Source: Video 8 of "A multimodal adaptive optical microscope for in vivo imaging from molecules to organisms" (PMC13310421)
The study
The authors built MOSAIC, one reconfigurable microscope that switches between light-sheet, label-free, super-resolution and two-photon imaging with adaptive optics, and tried it on cultured cells, tissue and living animals.

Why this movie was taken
It is the demonstration of several modes interleaved on the same live specimen, cultured human hTERT-RPE1 cells. Mitochondria (COX8a-StayGold) are blue-green and Golgi (β4Gal-HaloTag with a Halo dye) is orange. After a title card, labelled panels show widefield, lattice light-sheet (LLS), LLS-SIM, 3D-SIM and label-free oblique illumination (OI, grey, no fluorescent marker). Every 3 min the microscope took 1,000 OI images, 20 LLS volumes and one volume each of LLS-SIM and 3D-SIM, so panels update at different rates. A clock is printed (apparently h:mm:ss; 0:35:34 in the last frame). Scale bar 20 µm in that frame. Panel layout and magnification may change during the film.

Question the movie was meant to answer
What happens to cell shape, mitochondria and Golgi over time in these cells, and what does each imaging mode show of it?

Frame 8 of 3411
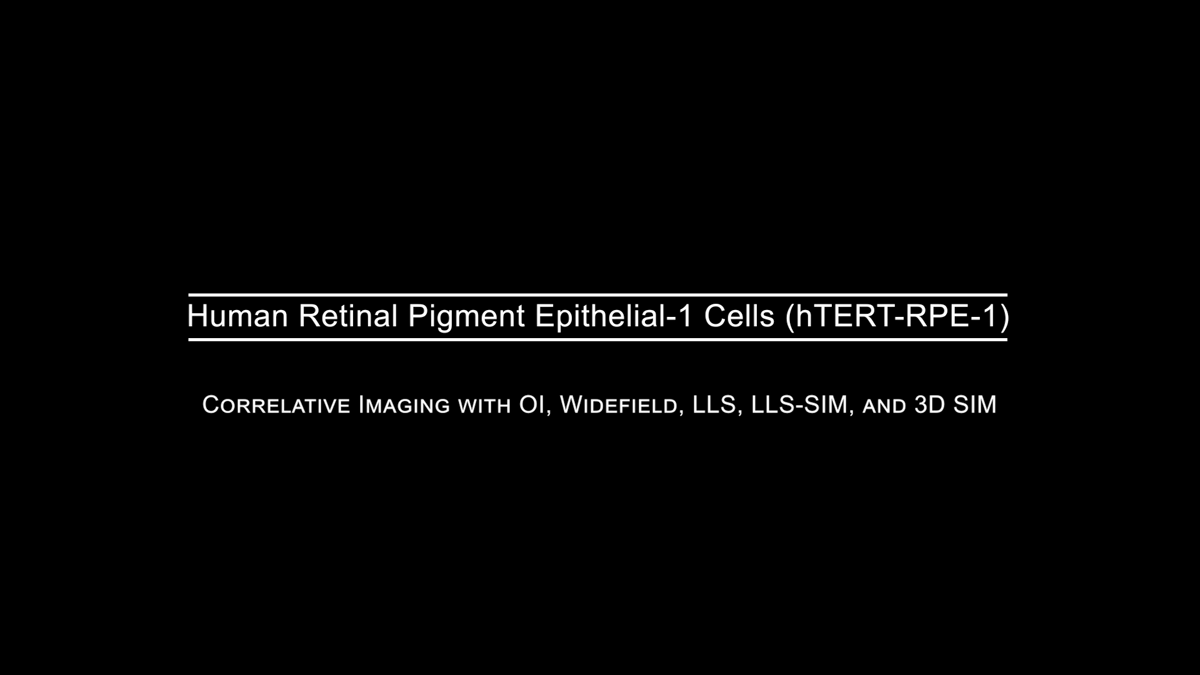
The system is a culture of hTERT-RPE1 cells, human retinal pigment epithelial cells kept dividing by telomerase. In other work they spread flat on the substrate and crawl with thin lamellipodia, which makes them good subjects for following organelles. COX8a-StayGold reports the mitochondria, because the COX8a presequence directs the protein into the matrix. Mitochondria normally form tubules that travel mainly along microtubules, divide through Drp1 and fuse through mitofusins and OPA1, so their shape reflects a running balance. β4Gal-HaloTag reports the trans-Golgi, where galactosyltransferase modifies cargo glycans. In interphase, dynein normally gathers Golgi stacks into a ribbon beside the nucleus, near the centrosome, while carriers leave for the cell surface and endosomes.

The experiment asks how these organelles move and remodel as the cell changes shape. Label-free OI should capture fast edge, vesicle and organelle motion from scattering; LLS should follow the labelled organelles in 3D at intermediate rates, and the SIM modes should resolve finer structure less often. A difference between panels could therefore reflect sampling or resolution rather than biology.

This frame is only the title card, naming the cells and modes, so the state of the cells, including whether any are dividing, cannot yet be judged.

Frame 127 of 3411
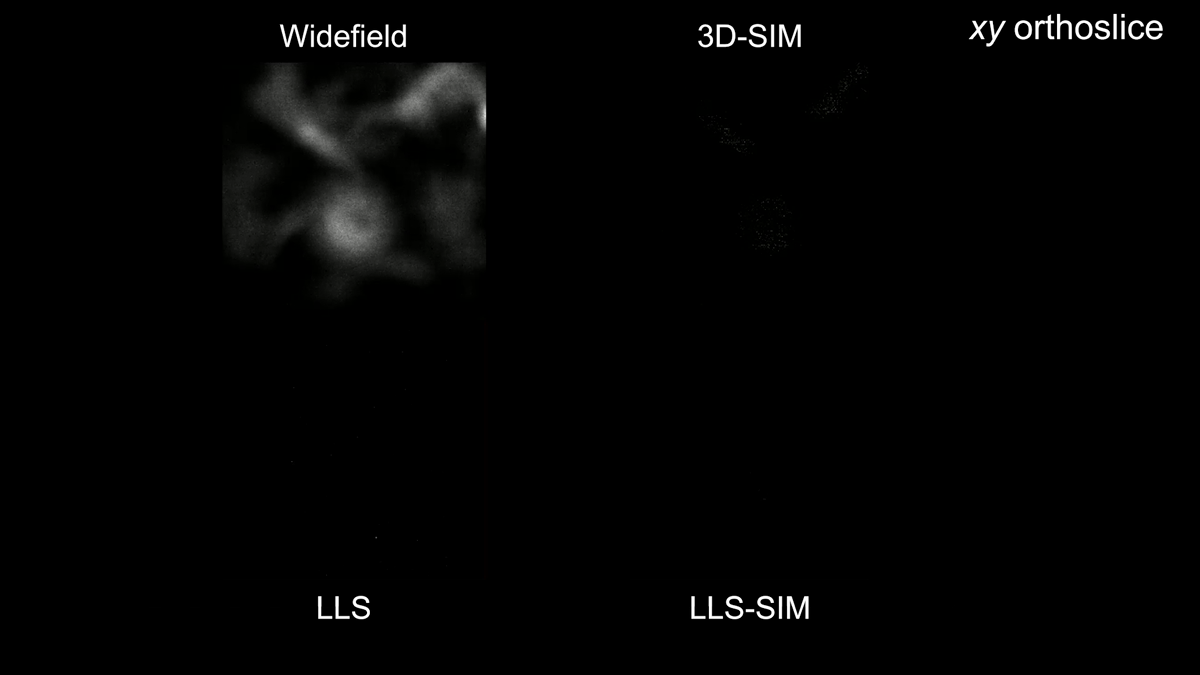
The cells come into view for the first time, but this xy slice probably lies just above or below most of their labelled organelles. Widefield shows a soft round body with a slightly dimmer centre and elongated bands from what look like neighbouring cells. LLS and LLS-SIM, which light only a thin sheet, are nearly empty at the same plane. The widefield haze is therefore mostly light from organelles at other depths, and the sparse speckle in 3D-SIM is more likely reconstructed noise than fragmented organelles.

The signal is shown without its marker colour, so I cannot assign it firmly; such broad, cell-filling haze would suit mitochondria better than a compact Golgi. The round body could be a rounded cell, perhaps in or near mitosis, when cortical tension makes cells taller, or mitochondria ringing the nucleus of a spread cell. In-focus slices should separate these. The interval shows no change over time in the cells themselves.

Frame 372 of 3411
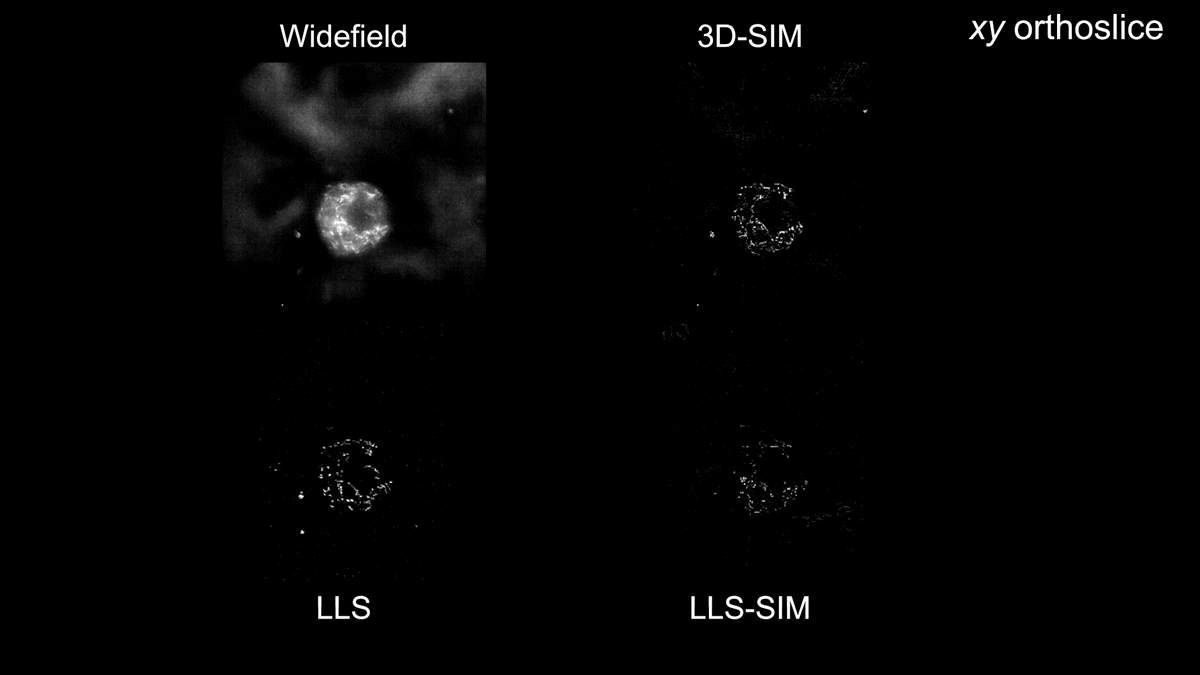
The round cell stands well above its flat neighbours, which settles the earlier ambiguity: it is a rounded, tall cell, not a spread one with mitochondria around its nucleus. This interval is best read as a focal sweep upward through the culture rather than elapsed time. The neighbours' fine tubular networks sharpen and then blur, while the round cell stays sharp at the current plane.

Those branching tubules, spread through the cytoplasm and running along thin processes, identify the signal as almost certainly COX8a-StayGold in mitochondria. In the round cell, mitochondria pack around an off-centre, label-free zone. That fits mitosis, when cortical actomyosin and osmotic pressure round the cell and the spindle region largely excludes mitochondria. Without a chromatin marker, an intact nucleus in a loosely attached or dying cell remains possible.

The dots in LLS and both SIM panels could be thin cuts through tubules, so they do not establish fission.

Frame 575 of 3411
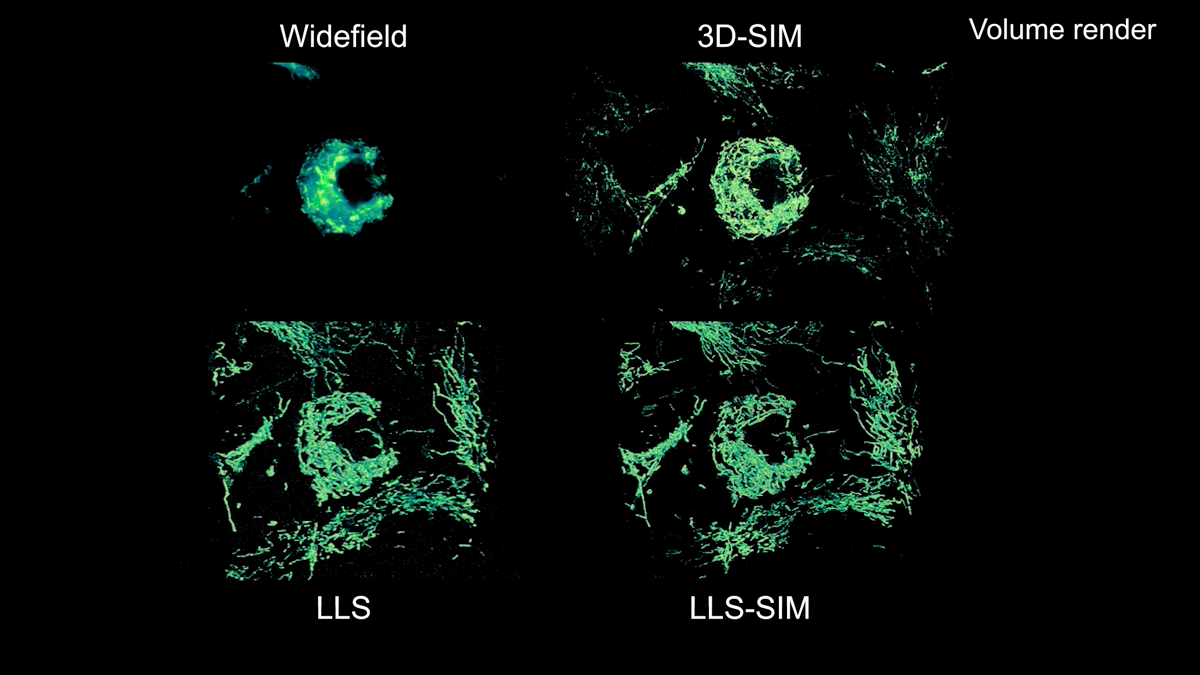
The round cell holds its mitochondria in a thick basket around a clear zone set to one side, and the volume render shows them as mostly long, intertwined tubules. The dots seen in single slices were therefore largely cuts through tubules rather than fragments. Before the render, the slices continue upward past the flat neighbours, and in 3D-SIM the cell's clear zone narrows toward the top, as a bounded compartment would.

The tubules do not settle the cell-cycle state. Other work describes strong Drp1-driven fragmentation by metaphase (PMC8595210), but the extent may differ between cells, so a tall, round body with a mitochondria-free zone still suits mitosis. An interphase nucleus displaced by crowded organelles is the alternative, and no chromatin marker decides between them.

The spread neighbours hold sparser tubules aligned along their processes, probably following microtubules. The gap in the basket is wider in LLS than in 3D-SIM, so it need not be a real opening. No change over time is established.

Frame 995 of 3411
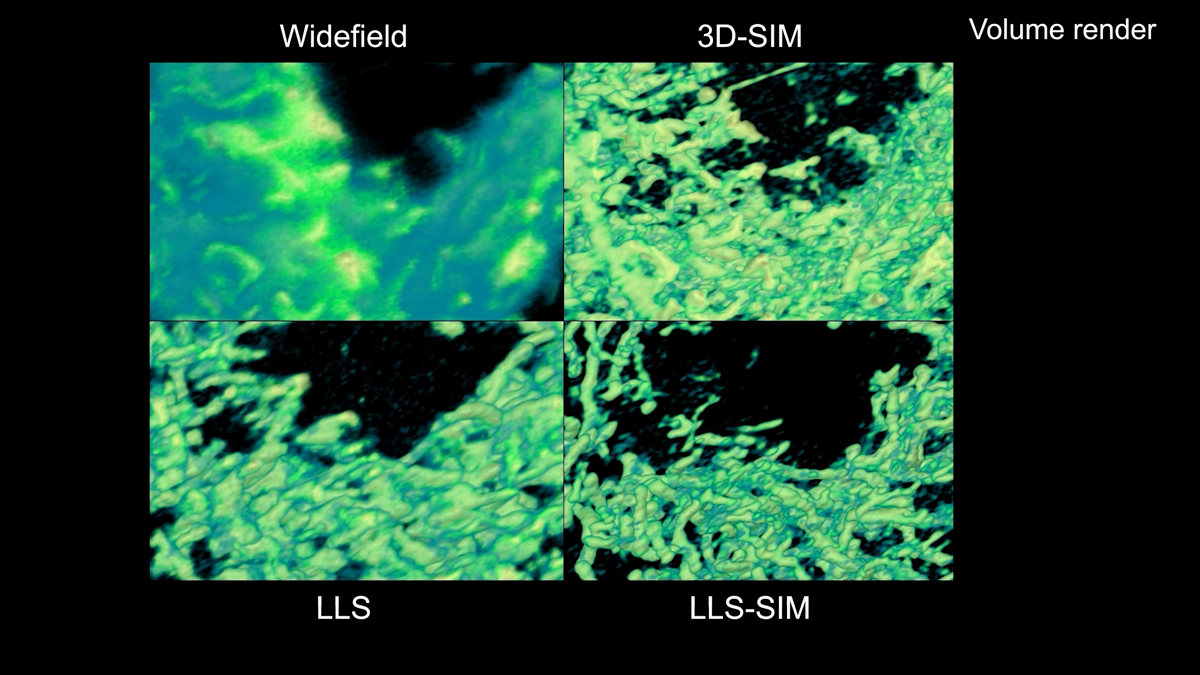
The cells show no change over time here: the viewpoint tilts and moves in on one rounded cell, so the apparent growth and turning are not biological. Seen from the side, this cell's mitochondria form a deep wall rather than a flat ring, tall compared with the thin networks of its neighbours. The tubules are long, bent and tightly interwoven, which further supports an intact network rather than fragments, although a still volume cannot show whether they are fusing or dividing.

The clear zone is a deep cavity that excludes most mitochondria, with a few thin tubules reaching into or across its margin, clearest in LLS-SIM. They could drape over a nucleus or lie at the edge of a spindle region, so the cell-cycle state stays open. Mitochondria packed this tightly probably reflect a rounded cell with little spread cytoplasm. Widefield merges neighbouring tubules and 3D-SIM appears stretched along depth, so LLS-SIM is the safest guide to tubule shape.

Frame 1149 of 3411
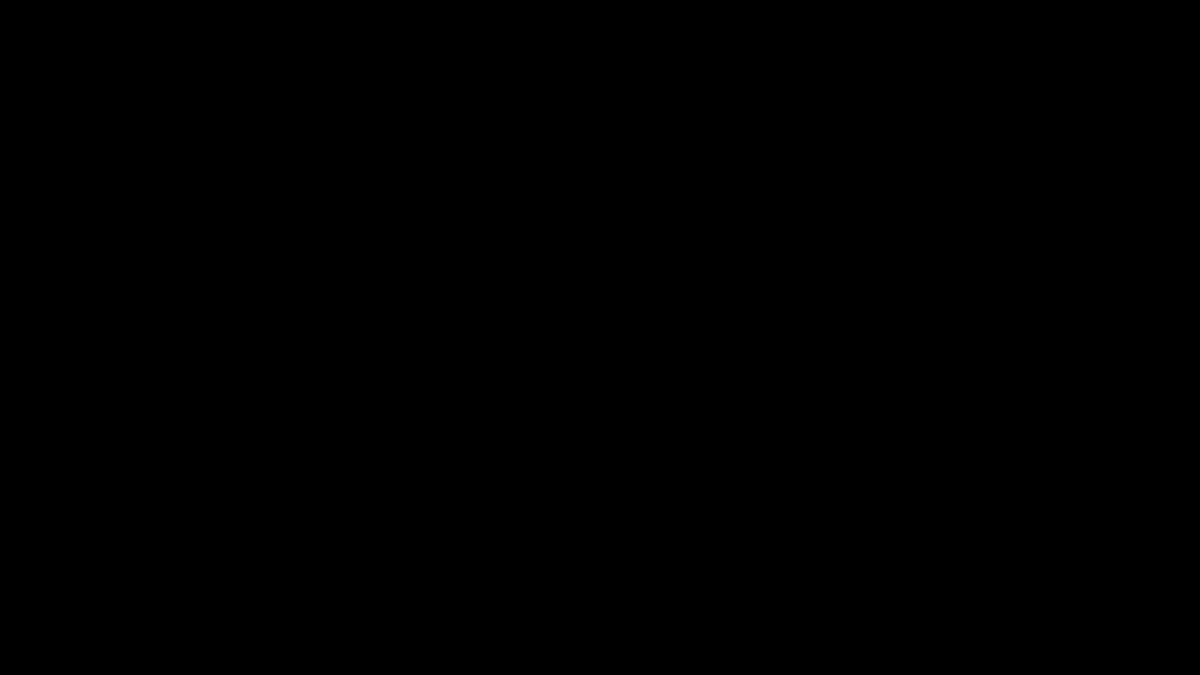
The rounded cell shows no change over time here: the view pulls back from the same still volume, then fades to black, so the disappearing signal is not loss of mitochondria or of their matrix reporter. With the whole cell in view, its mitochondria are clearly polarised, forming a deep crescent of interwoven tubules on one side of the clear zone and only sparse tubules on the other. In LLS, one thin tubule curves through the sparse side, following an arc like the rim of the zone. That would suit a mitochondrion bent around a nucleus, though a spindle region is still not excluded.

3D-SIM shows the crescent as a nearly closed ring, so the size of the opening remains uncertain. Long, thin tubules also lie outside the packed mass, and most of these continue into spread neighbours. The round outline is that of the mitochondria, because no marker shows the plasma membrane here.

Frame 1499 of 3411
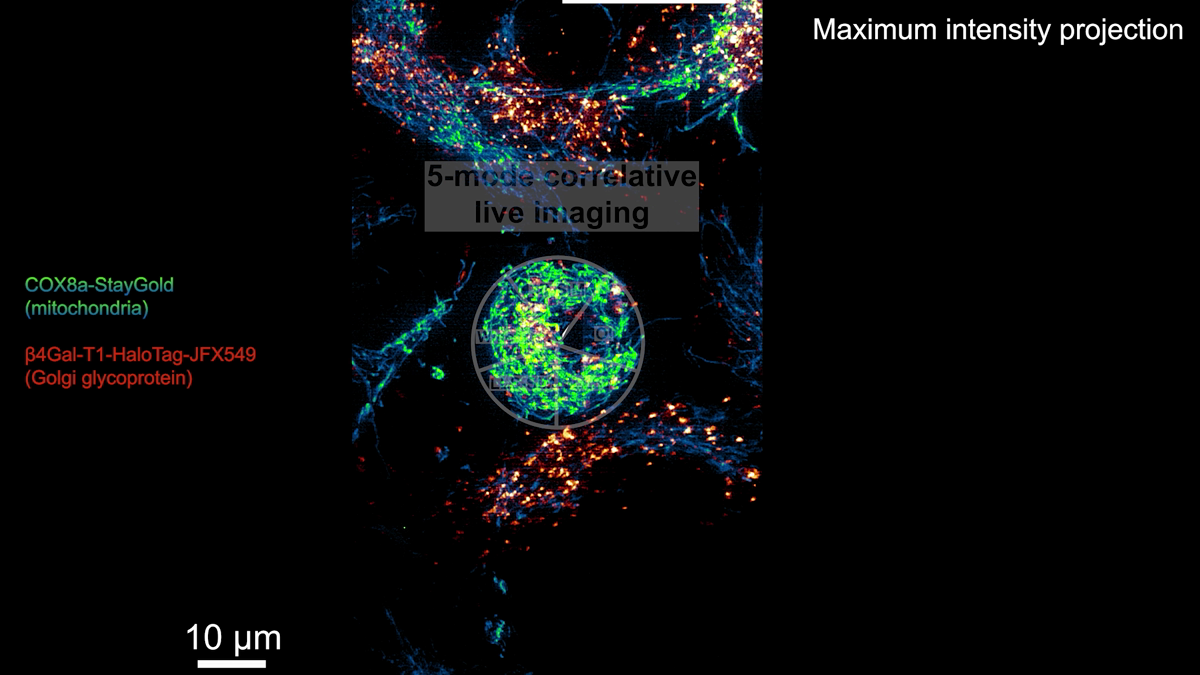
The rounded cell is seen whole in each mode in turn, and OI shows its surface for the first time: a granular disc about 25 µm across with steep, bright flanks on opposite sides. Its mitochondrial basket spans about 21 µm, so only a thin rim of cytoplasm lies outside it and the cell is compact and tall. Thin strands and ridges run from it toward the neighbours, perhaps retraction fibres or folds. The interior shows no clear nuclear outline or chromosome plate.

The β4Gal-T1 Golgi marker also appears. Spread neighbours carry it in many separate puncta rather than one compact ribbon. These could be dispersed Golgi elements, carriers, or endosomes and lysosomes receiving the fusion protein. The upper neighbour's puncta curve around a dark area of nuclear size. The lower neighbour's arc borders a much larger organelle-free area that matches a smooth region in OI about 40 µm wide, too large for a nucleus; a thin lamella or bare substrate fits better.

The round cell has fewer obvious puncta, some along the inner margin of the crescent. Golgi is normally dispersed in mitosis (PMC4679863), so this does not exclude division. The modes are swept in turn, so differences between them are not changes in the cell.

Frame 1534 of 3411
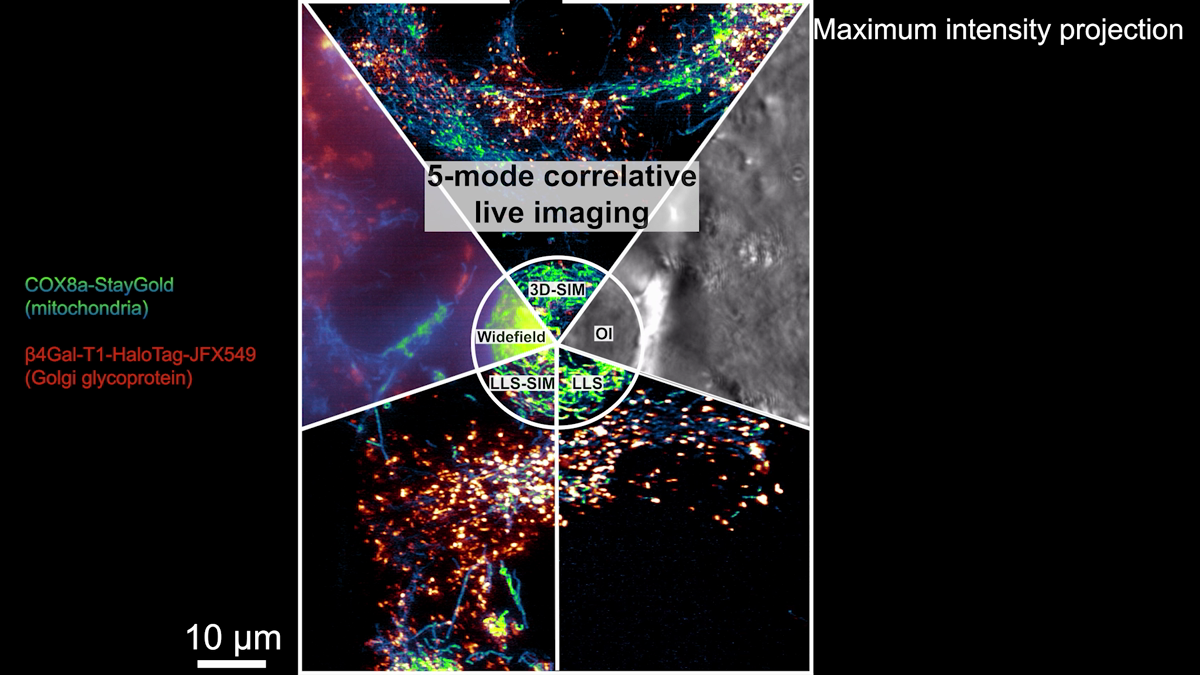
The cells show no change over time here, because the five modes are laid over one scene as matching wedges. In this layout the rounded cell's bright OI flank, where a steep surface deflects light, runs close to the outer margin of its mitochondrial basket. The two borders come from different modes but lie only a few micrometres apart, which supports a compact cell with little cytoplasm beyond its organelles, although thin lamellae could still escape notice.

Only part of the cell's interior falls in the OI wedge, so it cannot separate a nucleus from a spindle region. Strongly scattering granules over the adjoining area could be vesicles or lipid droplets, but debris on the substrate or in the optics would look the same in a still.

The lower neighbour's Golgi-marker puncta keep the same arc along the large organelle-free area in both 3D-SIM and LLS, so their dispersed arrangement is real. The extra puncta and mitochondria in LLS-SIM reflect contrast or depth coverage, not newly made organelles.

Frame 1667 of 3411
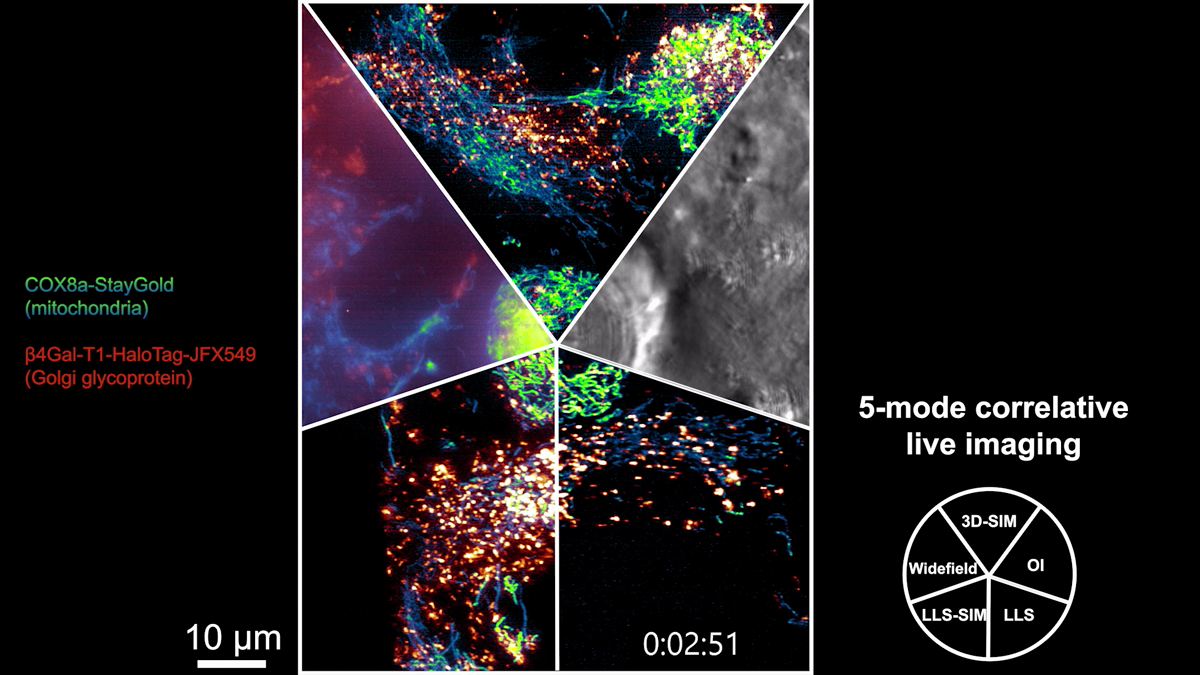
The culture is now played in time, and the first large change comes at 0:02:51, when all five modes jump together. Before it, LLS puncta and tubules jiggle and OI flickers slightly, while widefield and both SIM views hold still. The LLS and OI bursts change far less within themselves than across the jump, so each probably covers only a short part of the three-minute cycle, and the real speed between bursts is unseen.

Across the jump, a dense, bulky cell with both COX8a mitochondria and β4Gal-T1 puncta replaces loose tubules beyond the upper neighbour's void. Most landmarks shift together by only 2–3 µm, so a field shift alone cannot explain it; a thick cell moving into view or gathering its organelles could.

The lower neighbour's arc of puncta persists along the organelle-free area with individual puncta rearranged, as expected of moving carriers or endosomes. The rounded cell keeps its basket of long tubules. In OI its bright flank has reshaped and concentric bands cross its edge, possibly fringes from a curved surface.

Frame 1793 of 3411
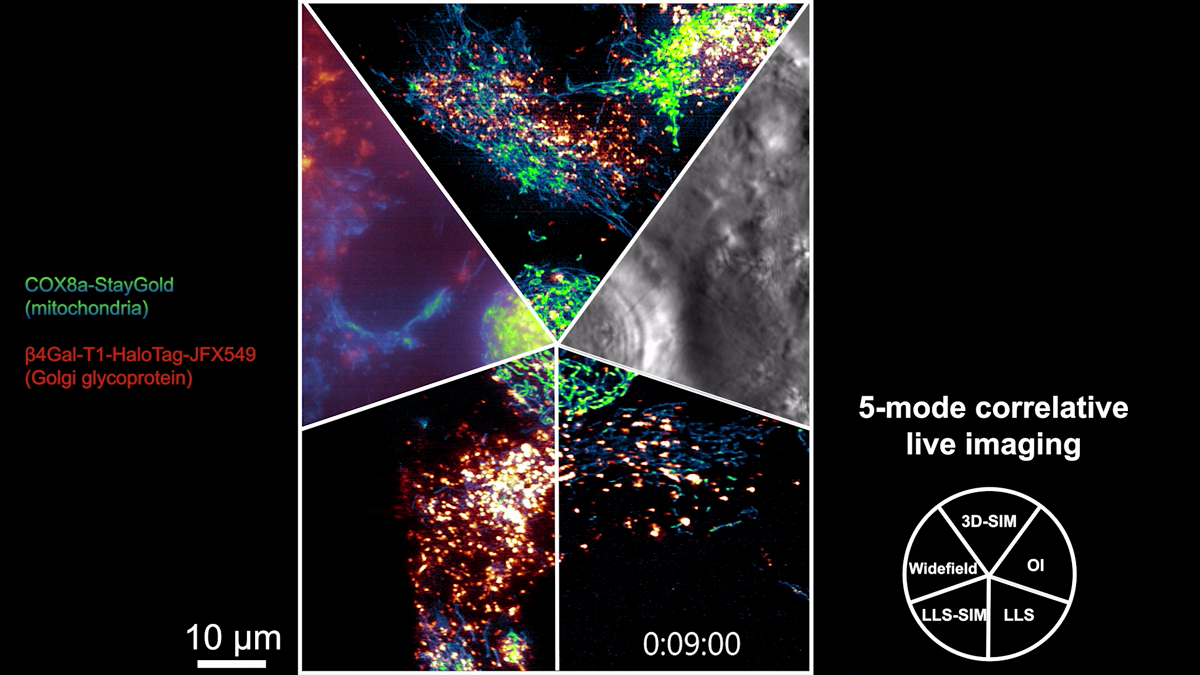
The rounded cell keeps its mitochondria as a connected-looking basket of long tubules over six minutes while its surface and interior rearrange. In OI its ragged flank becomes a broad, smooth band at the update near 0:06:00 and a wider, more uneven one at 0:09:00, probably because the actomyosin cortex is changing shape. The basket's margin in LLS draws in and then reaches out again, so there is no steady spreading or contraction. More β4Gal-T1 puncta appear inside the basket in 3D-SIM, where Golgi elements or carriers may have moved into the imaged depth.

The dense upper cell stays bulky but keeps tubules extending toward its neighbour, which weakens the idea that it was starting to round up. The lower neighbour's puncta shift individually, and the whole arc travels about 7–8 µm while the upper neighbour's organelles move by less than 1 µm. A shared field shift cannot do this, so the lower neighbour is probably crawling or retracting. All modes change in steps about three minutes apart, so paths between those steps are unseen.

